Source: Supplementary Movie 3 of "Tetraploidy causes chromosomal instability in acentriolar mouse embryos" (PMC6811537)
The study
The authors block cytokinesis in CD1 mouse embryos with the actin drug Latrunculin B at the 4-to-8-cell transition, giving embryos of four binucleated blastomeres. They film later divisions live to test how genome doubling affects division in cells that lack centrioles at this stage.

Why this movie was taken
It shows mitosis in a 4-cell binucleated embryo, as a three-dimensional reconstruction made in IMARIS. Grey: microtubules (SiR Tubulin in the paper's matching experiments). Magenta: surface-rendered spindle poles, apparently from CDK5RAP2:GFP, which labels microtubule-organising centres; these are computed surfaces, not raw signal. Chromatin is not shown. Single panel. The printed clock is in minutes, with 0' at nuclear envelope breakdown and a last frame at 51' labelled anaphase; the paper gives 3 min acquisition intervals. The view is rotated part-way through, so some apparent motion is a change of viewpoint. Yellow arrows, when present, mark spindle poles. No scale bar is visible in the first and last frames.

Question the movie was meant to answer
How are microtubules and spindle poles arranged in space, and how does this change, during mitosis of a cell that begins with two nuclei?

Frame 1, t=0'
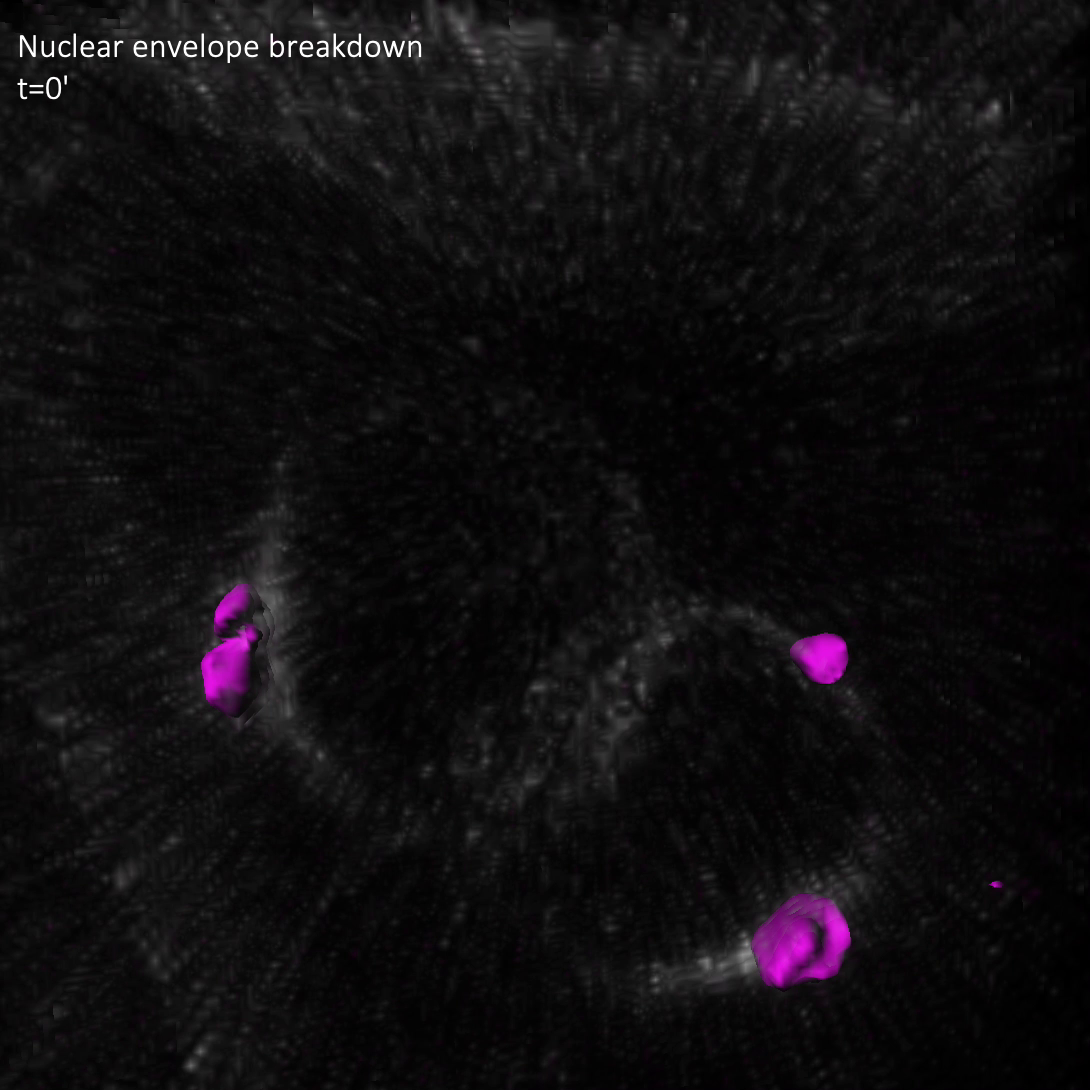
This blastomere is a mouse embryonic cell that skipped one cytokinesis, so it enters mitosis with two nuclei and a doubled genome. Mouse blastomeres at this stage lack centrioles. From other work, their microtubules grow from dispersed acentriolar MTOCs and around chromatin, and motors and crosslinkers then sort them into a bipolar array while pole material clusters. Without a centriole pair to set the pole number at two, the geometry of two separate chromosome sets could matter. The experiment asks whether each nucleus builds its own spindle, whether both share one, and whether extra poles survive.

At nuclear envelope breakdown no spindle exists yet. Faint microtubules curve around two dark, tubulin-poor regions, probably the territories of the two nuclei, since chromatin is unlabelled; they meet in a diffuse, mottled band between them. CDK5RAP2-marked pole material is already gathered into three main foci at the outer edges of these territories: a lobed cluster, perhaps several MTOCs coalescing, beside one, and two separate foci flanking the other. The densest microtubules run from the largest focus along the nuclear rim, suggesting that it is already nucleating or anchoring them. The cell therefore begins with more than two candidate poles, though whether these become true spindle poles is still open.

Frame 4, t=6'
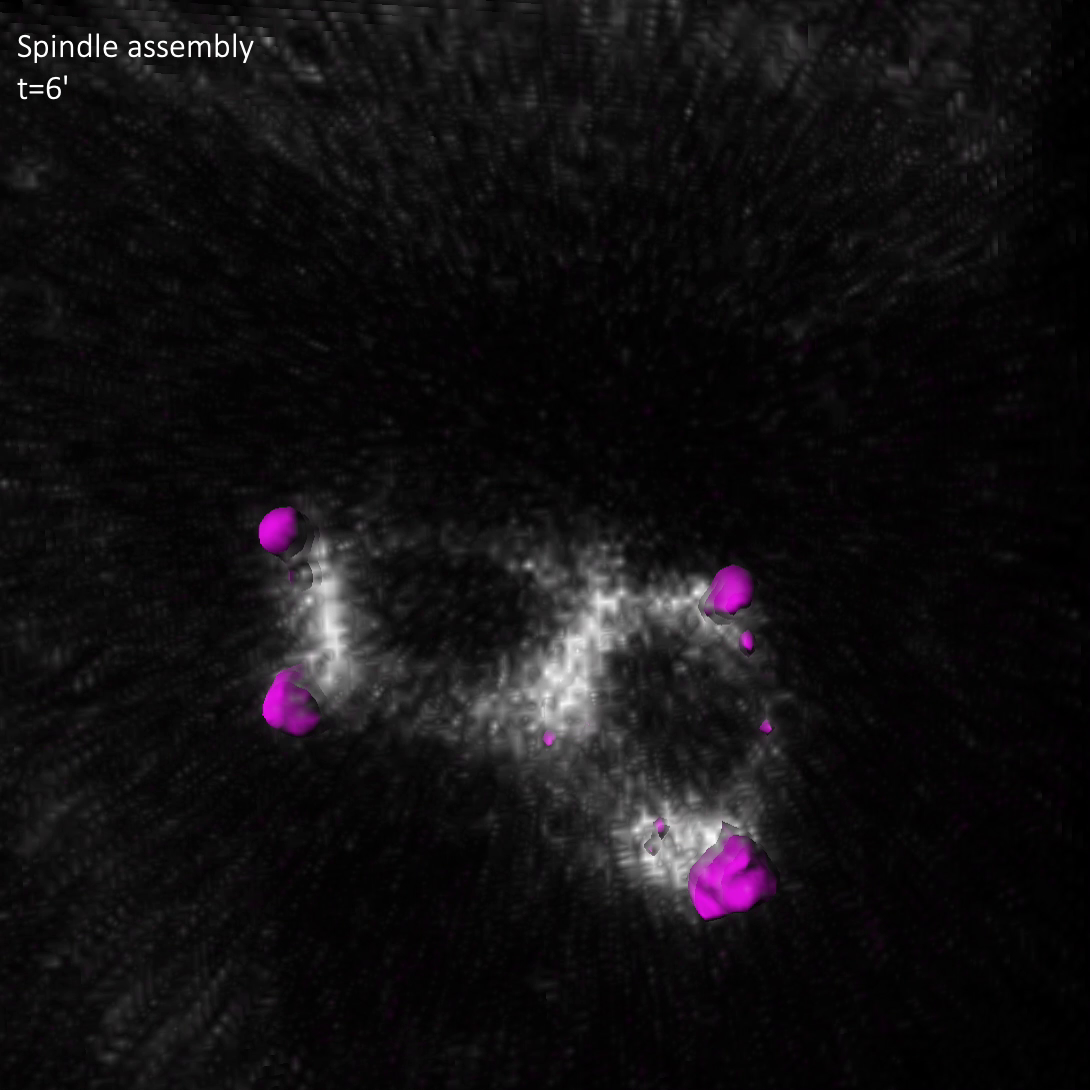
The cell is now building its spindle quickly, and pole material is dividing between the two nuclear territories. The lobed CDK5RAP2 cluster beside one territory splits into two foci by 3 min, and these are further apart by 6 min, with a dense microtubule band running between them. This corrects my suggestion that the cluster was coalescing. Outward sliding of antiparallel microtubules, probably by kinesin-5, could drive the split. Each territory is now flanked by two main foci, four in all, as if each nucleus were starting its own bipolar array.

Microtubules also thicken strongly between the territories, away from the large foci, which suggests chromatin-driven nucleation or capture there as well as growth from MTOCs. That shared band already links the two arrays. Meanwhile the outer foci draw inward and the tubulin-poor territories shrink, consistent with microtubules invading the former nuclear space. Tiny CDK5RAP2 foci near one territory may be minor MTOCs or fragments, though surface thresholding could also create them.

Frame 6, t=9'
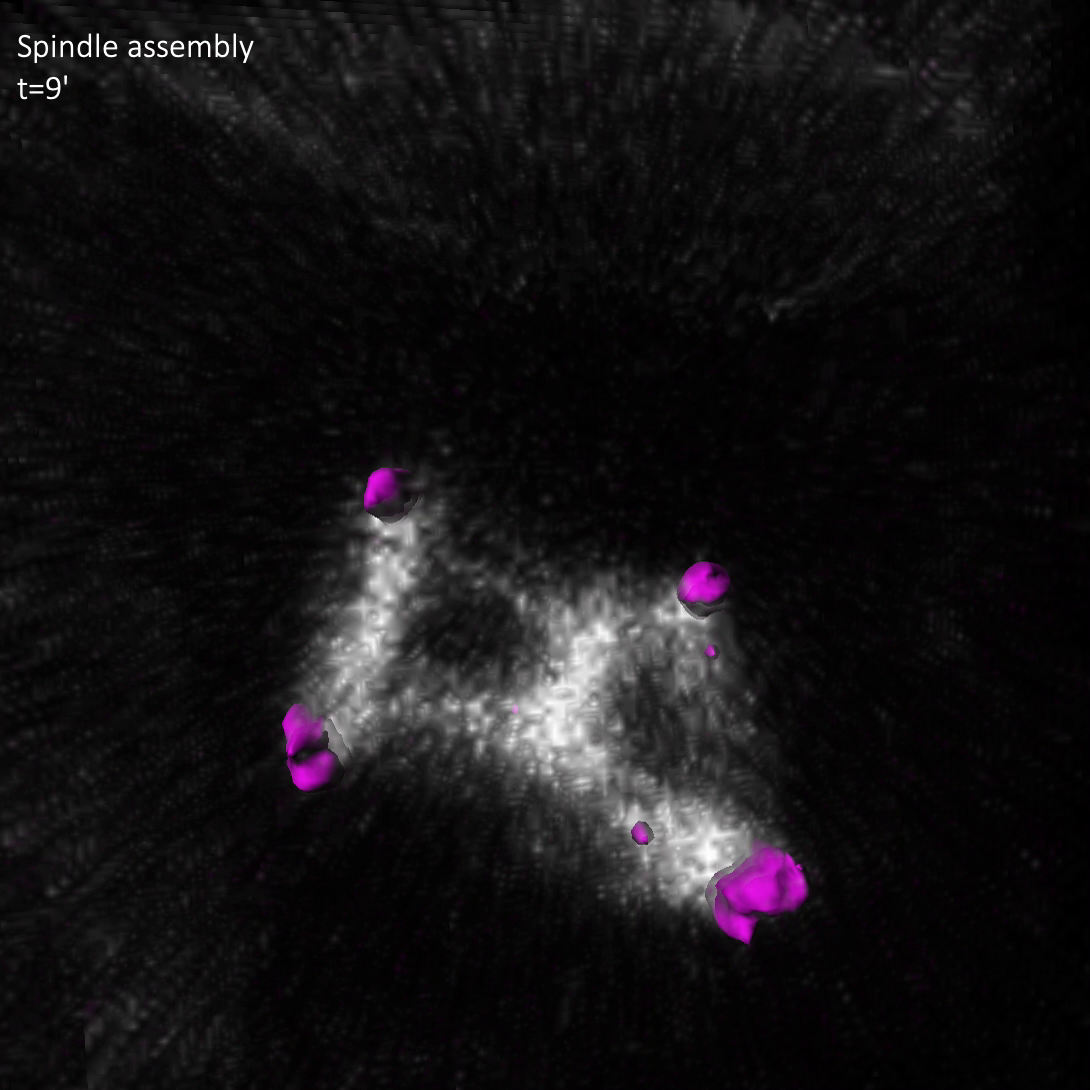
The two microtubule arrays are becoming spindle-like while joining more firmly through the middle. The sister foci that split earlier keep separating, their spacing growing by more than half in 3 min, and the bundle between them lengthens and thickens with them. This fits continued antiparallel sliding plus polymerisation. The other nucleus's pair, already far apart, widens only slightly.

One pole of the first pair also swings toward a pole of the second, while the opposite two stay far apart. Minus-end motors such as dynein or kinesin-14 could be pulling poles together through linking microtubules, but tilting of the lengthening array would look similar, so this is not yet pole fusion.

The shared band now runs continuously to the largest focus, and both tubulin-poor territories shrink further, so microtubules are probably closing in on the chromosomes. Fewer minor CDK5RAP2 foci remain, perhaps absorbed by larger ones, although none is seen merging. Four main poles persist.

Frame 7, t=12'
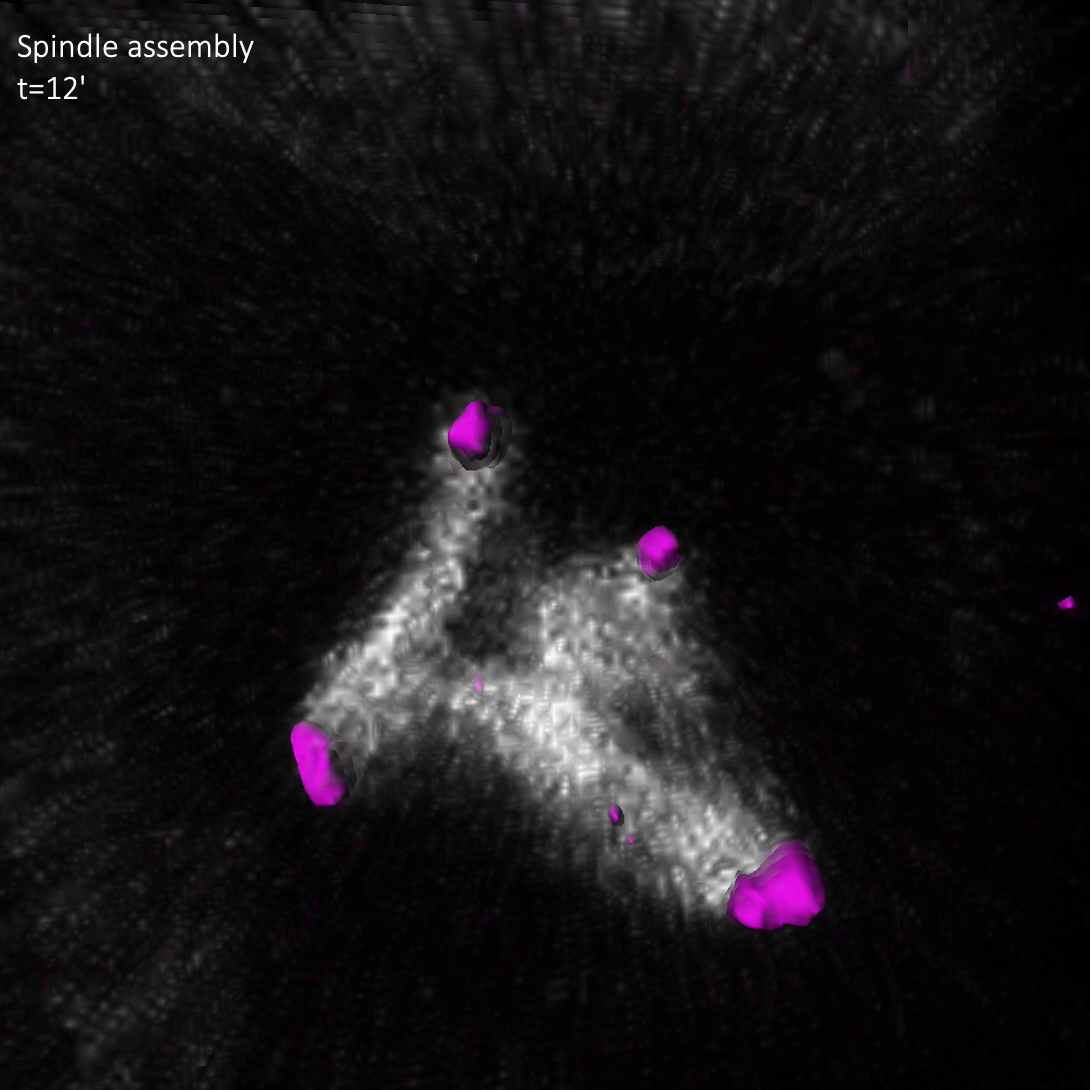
The two nuclear arrays are elongating while their poles sort unequally, so the cell may be moving toward a shared spindle axis. The pair formed by the early split is still separating, by more than a third in 3 min, with its bundle lengthening between the poles. The other pair now widens too, though more modestly, consistent with continued sliding and polymerisation in both.

One pole from each pair approaches the other, narrowing that gap by about a third, whereas the opposite two stay equally far apart. No dense bundle directly joins the approaching poles; the arrays link mainly through their middles. This favours pivoting around the shared band over direct pole-to-pole pulling, although depth and viewing angle limit these distances.

Microtubules now fill most of the second territory, and the first is a narrowing wedge, probably as chromosomes are engaged. The two-lobed pole has become one elongated CDK5RAP2 body, suggesting local pole compaction. Four main poles remain.

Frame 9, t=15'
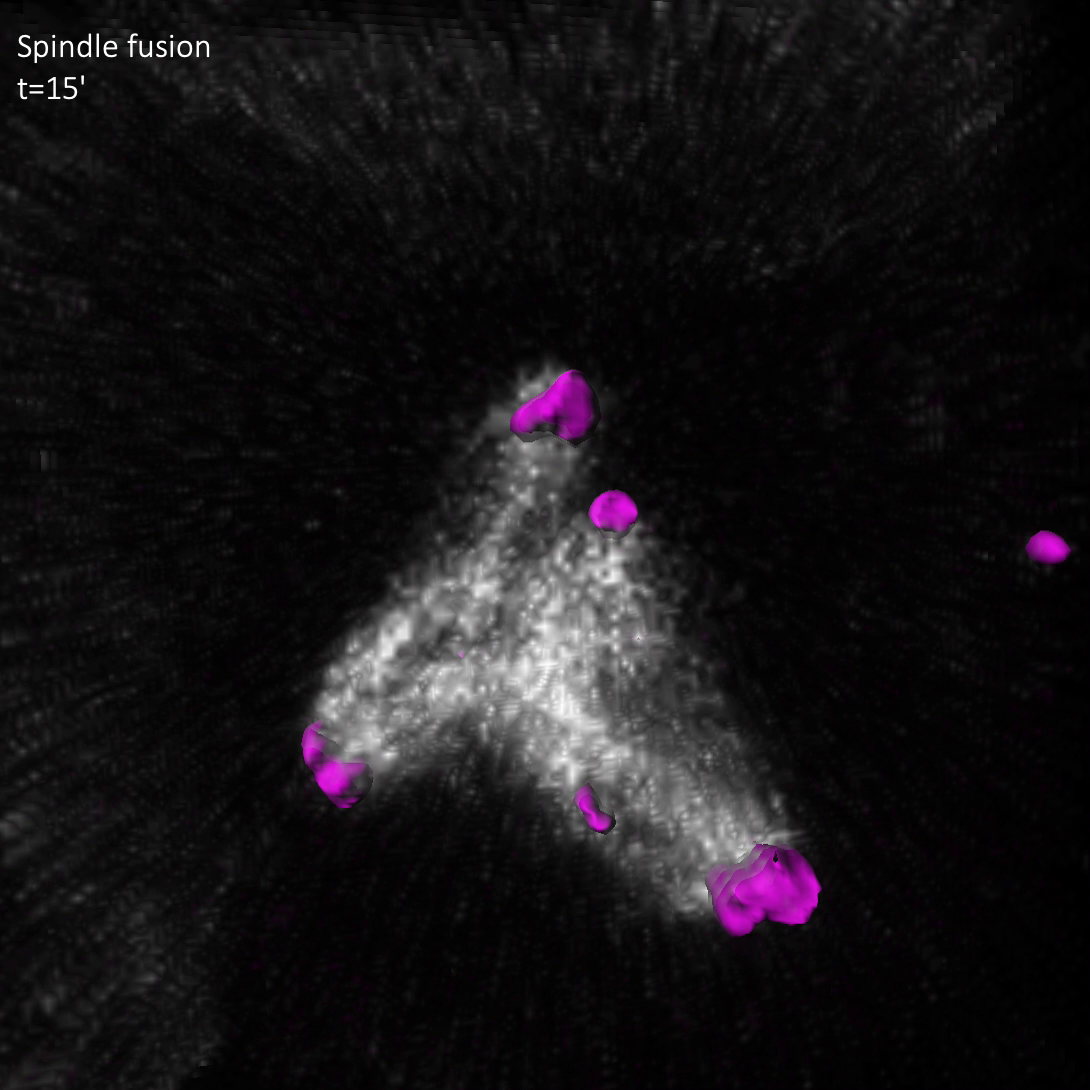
The two nuclear arrays are now merging into one spindle body, while their poles remain separate. Microtubules fill most of the tubulin-poor wedge between them, leaving only a slit near the two approaching poles, so the arrays seem to be zipping together from the shared band outward. Crosslinkers and motors such as kinesin-14 or kinesin-5 could bundle microtubules from both arrays.

The approaching poles nearly halve their gap in 3 min and both arrays lengthen by about 15%. The angle between the arrays still opens in this view, from about 44° to 54°, so the pivoting I favoured earlier continues. It cannot act alone, because the opposite poles draw slightly closer instead of spreading, and the midpoints of the two arrays come together by about a fifth. Lateral zippering, perhaps helped by dynein gathering minus ends, could supply that sideways approach.

The joined spindle is therefore lopsided, with one end converging and the other split. The pole I called compacted is lobed again, weakening that reading. A minor CDK5RAP2 focus beside the largest pole's array has enlarged, perhaps by MTOC clustering, but organises no obvious extra pole.

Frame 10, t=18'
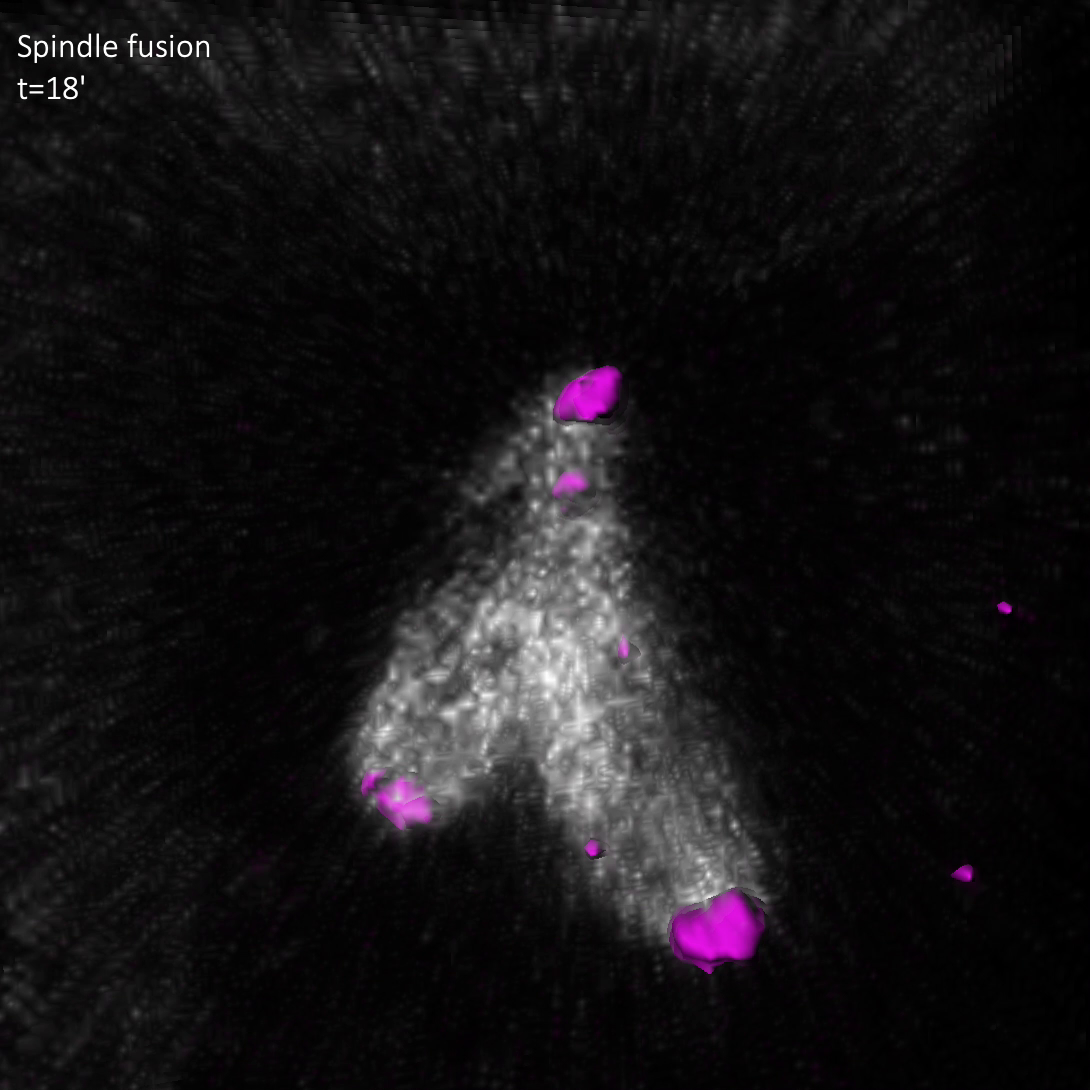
The two arrays are now drawing together sideways and swinging toward a common axis, so the fused spindle is becoming narrower and longer. Their midpoints close by about a third in 3 min, and the angle between them falls from about 54° to 43°, reversing the earlier opening. The split-end poles, which had barely moved, draw together by about a quarter, and the converging poles close by a similar fraction. Each array still lengthens, the one ending at the largest pole by about 15% and the other by 5%. Crosslinkers and minus-end motors probably align neighbouring bundles while sliding keeps extending them. The spindle rolling about its long axis could also shorten both gaps, especially as two poles now look veiled by microtubules.

Joining is uneven. The slit near the converging poles fills with microtubules, as zippering predicts, whereas the cleft at the split end is no shallower, so that end closes by swinging. At the converging end, the inner pole comes almost into line behind the outer one, and microtubules extend past it toward that outer pole. It may be losing its role as a separate end, but the two CDK5RAP2 bodies have not fused. The minor focus I thought was enlarging has shrunk, so MTOC clustering there is not supported.

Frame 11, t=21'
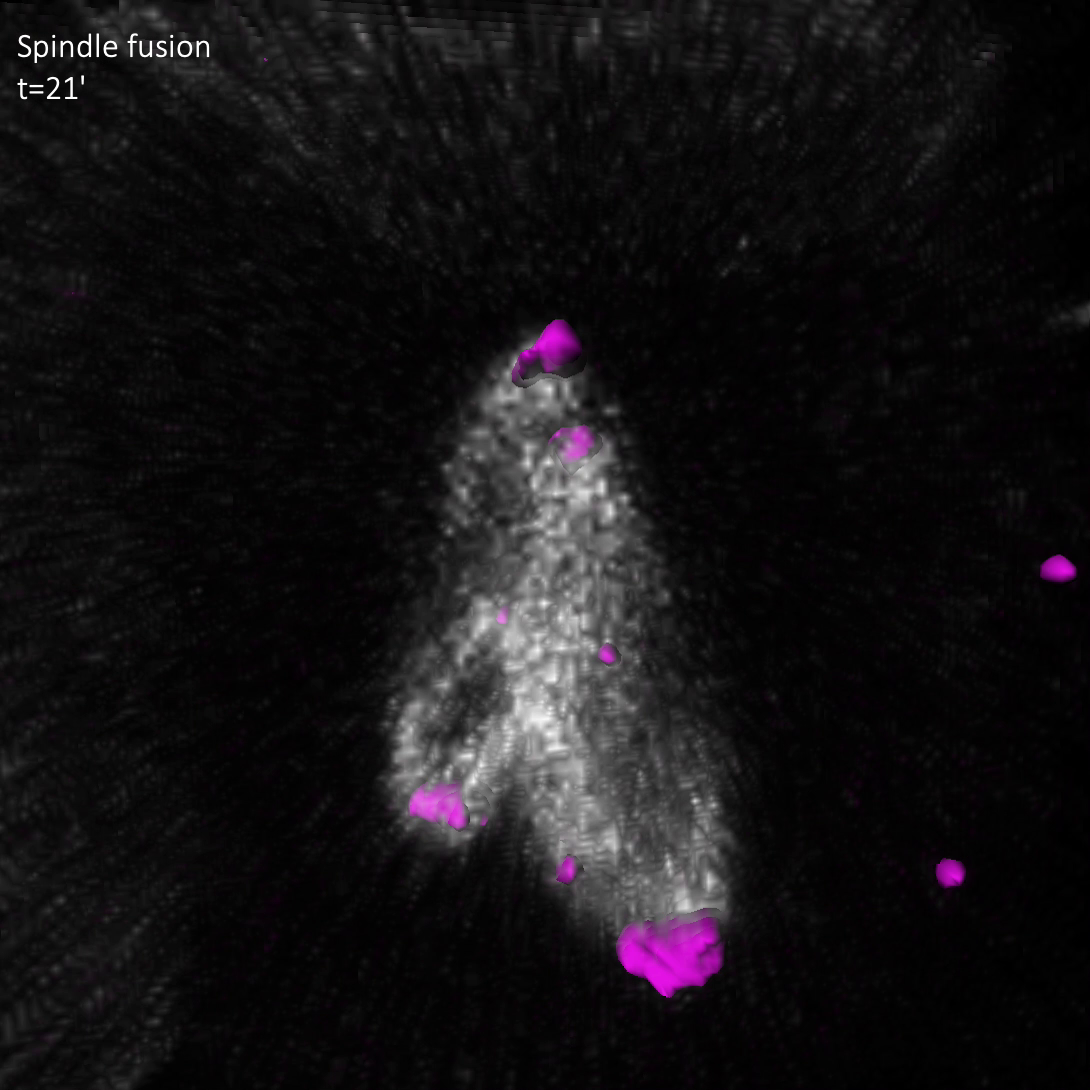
The fused spindle keeps closing at its split end, while convergence at the other end pauses. The split-end poles draw together by about another fifth as the arrays lengthen by roughly 5 to 10%, so sliding and polymerisation probably still push poles outward along the shared axis. The cleft between the two arms also loses about two-fifths of its depth as microtubules fill its apex, which it had not done by 18'. Zippering therefore now reaches this end too, on top of the arms swinging closed, with the angle between the arrays falling from about 43° to 24°. Dynein-driven pole gathering or a roll of the spindle could contribute.

At the converging end, the two poles keep roughly the same spacing, and the inner one shifts to the other side of the outer one. That fits some rolling, so their earlier approach may be partly projection.

In the shorter arm, microtubules now form two bands that converge on its pole around a tubulin-poor pocket. In another binucleated cell from this study, filmed with a chromatin label, chromosomes occupy the similar hollow centres of the two arrays at this stage, so the pocket may hold chromosomes. Two CDK5RAP2 foci outside the spindle look larger but organise no visible array. Four main poles remain.

